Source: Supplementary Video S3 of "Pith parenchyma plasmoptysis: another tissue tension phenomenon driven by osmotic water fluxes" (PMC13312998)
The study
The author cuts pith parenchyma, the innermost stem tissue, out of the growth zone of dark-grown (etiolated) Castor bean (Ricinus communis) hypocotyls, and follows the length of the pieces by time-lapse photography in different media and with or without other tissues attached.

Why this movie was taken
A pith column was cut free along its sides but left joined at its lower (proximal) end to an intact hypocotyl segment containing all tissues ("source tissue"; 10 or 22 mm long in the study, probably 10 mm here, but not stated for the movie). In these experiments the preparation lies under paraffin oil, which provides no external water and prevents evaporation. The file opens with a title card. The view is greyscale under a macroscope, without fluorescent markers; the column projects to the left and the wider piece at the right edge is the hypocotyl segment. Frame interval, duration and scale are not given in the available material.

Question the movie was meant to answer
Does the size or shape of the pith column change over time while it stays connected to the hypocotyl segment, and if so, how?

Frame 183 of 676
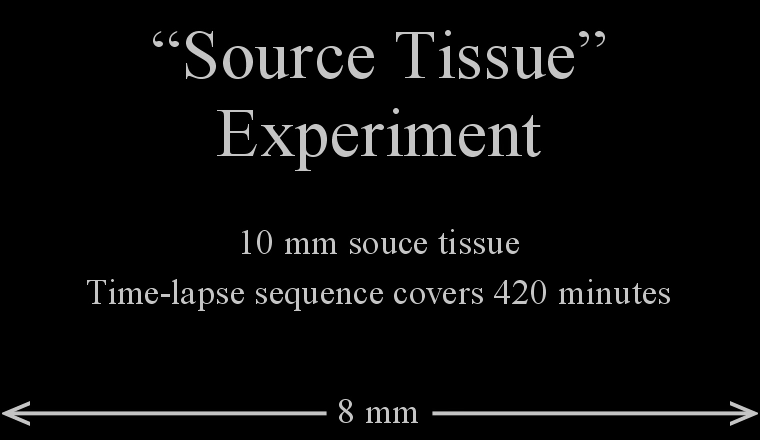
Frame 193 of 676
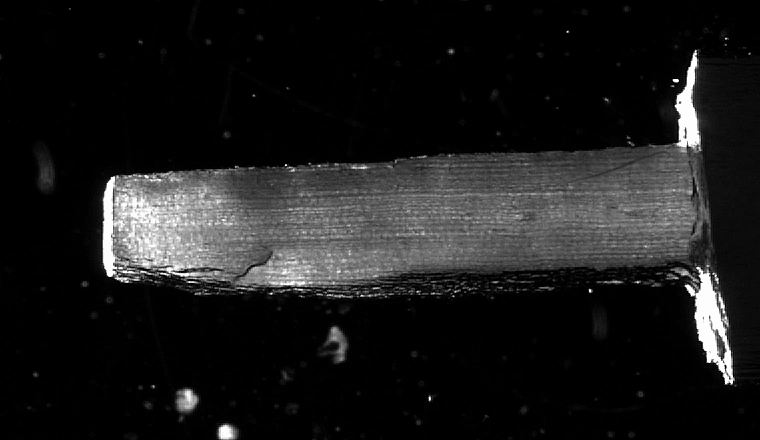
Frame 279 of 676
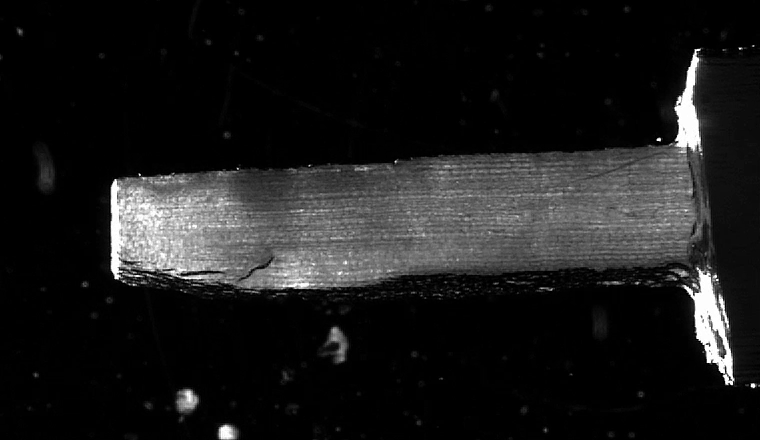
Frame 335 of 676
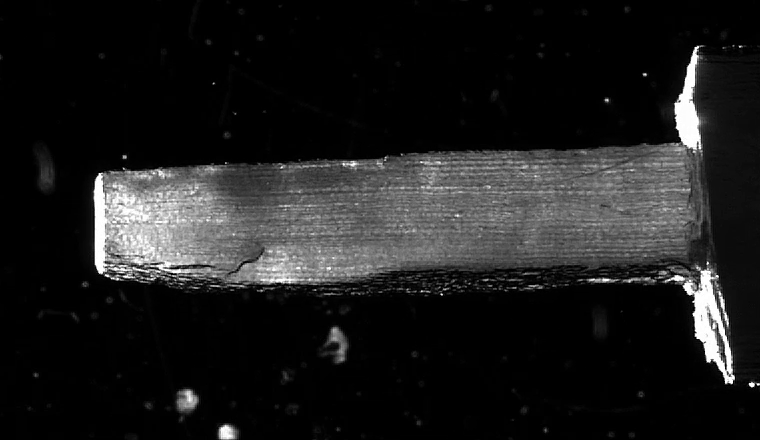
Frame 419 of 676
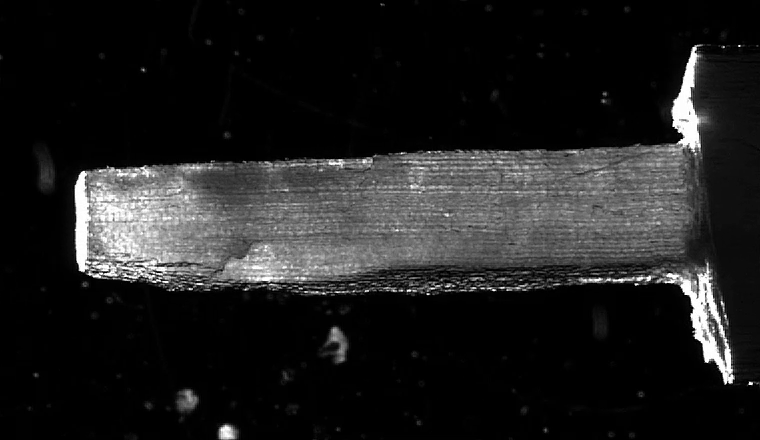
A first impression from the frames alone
The connected pith shortens for minutes before it starts to lengthen. Frames: after the held image, the free end retreats about 0.11 mm within about 12 frames. Surface marks shorten by about 1%, distal ones most, and the tissue is back at its starting length only near frames 305-310. Knowledge: pith freed from compression is expected to lengthen elastically, then gain water if any is available, so an early contraction is not the simple prediction. Inference: cells may first lose water or solutes to cell walls, cut surfaces or intercellular spaces (a wound response), and import then overtakes that loss. The distal bias fits distance from the supply. A source-free piece in movie S2 also shortens at first, so the loss probably arises in the pith and the reversal is the part that may need the source. Settling, tilt or loss of the surface film could contribute.

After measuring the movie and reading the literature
Cut-out stem pith shrinks before it lengthens
A strip of inner stem tissue still joined to the intact stem shortens by one to two percent over about 12 minutes before it lengthens, as the source paper itself plots, describes and explains; only the uneven spread of that shortening, seen here in one specimen, goes unmentioned there.

When pith is cut out of a growing stem, the textbook expectation is that it springs longer. In this movie it first gets shorter, in 1 of 1 column shown. A still image is held until frame 257; from then on the free end retreats 10 px, about 0.11 mm, by frame 269. The title card's 420 minutes over about 418 frames makes that about 12 minutes. Marks on the tissue approach one another by about 1.05%, alike in seven rows, while background and base stay still. The same tracking on later frames gives only small positive strains.

One detail of the first reading needs correction. The free end is back at its starting place near frame 305, but the base has also moved outward by then; the tissue between the marks regains its length only near frames 315-323.

The shortening is uneven: about 2.6% near the cut tip and 0.2% near the intact stem, tip above base in 7 of 7 rows. The base turns to lengthening first, but the zones between do not follow in order and one could not be measured, so a front of water moving outward is not shown. An isolated piece in oil, movie S2, shortens by about 2.3% without a one-way gradient, though its ends may contract more than its middle, which speaks for cut damage. A piece in aqueous medium, movie S1, lengthens at once. Thus the contraction does not need the source, as the first reader supposed.

The paper says all of this except the gradient. Its abstract states that the pieces shrank upon isolation. The Results report 96-98% without source, and weaker contraction followed by expansion after about 15 minutes with source, citing this movie. Figure 4B plots both dips, eight replicates each. The Discussion attributes them to cell sap freed by cutting, which draws water from intact cells, and rejects elastic recoil because the change takes minutes.

The cause remains inference. No volume, turgor or wall-sap strength was measured in oil-kept pieces, the two width measures here disagree, and depth bending cannot be excluded from one view. Isolated pieces also elongate slowly later, so source tissue is needed only for a fast reversal; that part of the reading is too strong.

What is left is a tip-to-base gradient in one specimen. Water entering from the base, extra damage at the tip, or bending would each fit. The main finding is real and already reported and explained in the source paper.

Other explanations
1. Tilt, settling or bending. For: marks also shift up to 4-5 px sideways and back, most at the tip; distal strain differs across rows, -3.3% at the top to -1.8% at the bottom, so some in-plane bending or shear is present there. Against: that rotation is under 0.01 rad and shortens the image negligibly; whole-column strain agrees across 7 rows (SD 0.07%); the dip also occurs in an isolated piece (S2) and in the author's plotted data. The end face was measurable only to frame 267 (10.3 to 8.8 px), too inconsistent to settle tilt. About 10% as main cause; may add to the distal excess.
2. Loss of surface film or glare: would move the bright rim, not internal marks. Under 3%.
3. Elastic recoil from prior tension: the author rejects it because a purely elastic process should end within about 3.6 s. Slow viscoelastic recoil is not excluded; about 10-15%.
4. Temperature or oil effects: untested, about 5%.
5. For the gradient only: distance from the water supply (about 45%), extra damage at the cut tip, developmental gradient, or bending. The isolated piece shows no one-way gradient, which fits the first; but its ends contracted more than its middle in a check (-2.5 and -2.7 against -1.65%), which favours a cut-end effect, and a check did not reproduce that cleanly (-3.6 to -1.5%).

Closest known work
PMC13312998 (source, opened): same contraction, same movie, same with/without source comparison and same type of explanation; it treats the column as one length, so only the local strain pattern is left. Hejnowicz and Sievers 1995: cited by the source for the same contraction; not found in the searchable collection, not read. PMC9923213 (passages opened): broken plant cells release contents to the apoplast and cells are proposed to shed water; a wound-signalling model with membrane depolarisation, no pith length. PMC6093493 (passages opened): isolated epidermal strips shrink on plasmolysis; outer tissue, not pith in oil.

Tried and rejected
Camera drift or magnification change (background and base fixed). Splice or held-frame jump: the still is the first image and motion then decelerates smoothly. Tissue width as a test of volume loss: mark-based and edge-based values disagree. End-face width as tilt gauge: saturated and inconsistent after frame 267. Two-ended contraction in S2: seen in a check, not robust in a check. Late distal strain: runs disagree, about -2% in a check against recovery in a check. Clean base-to-tip order of reversal: not found. Return to starting length at 305-310: true for free-end position only.

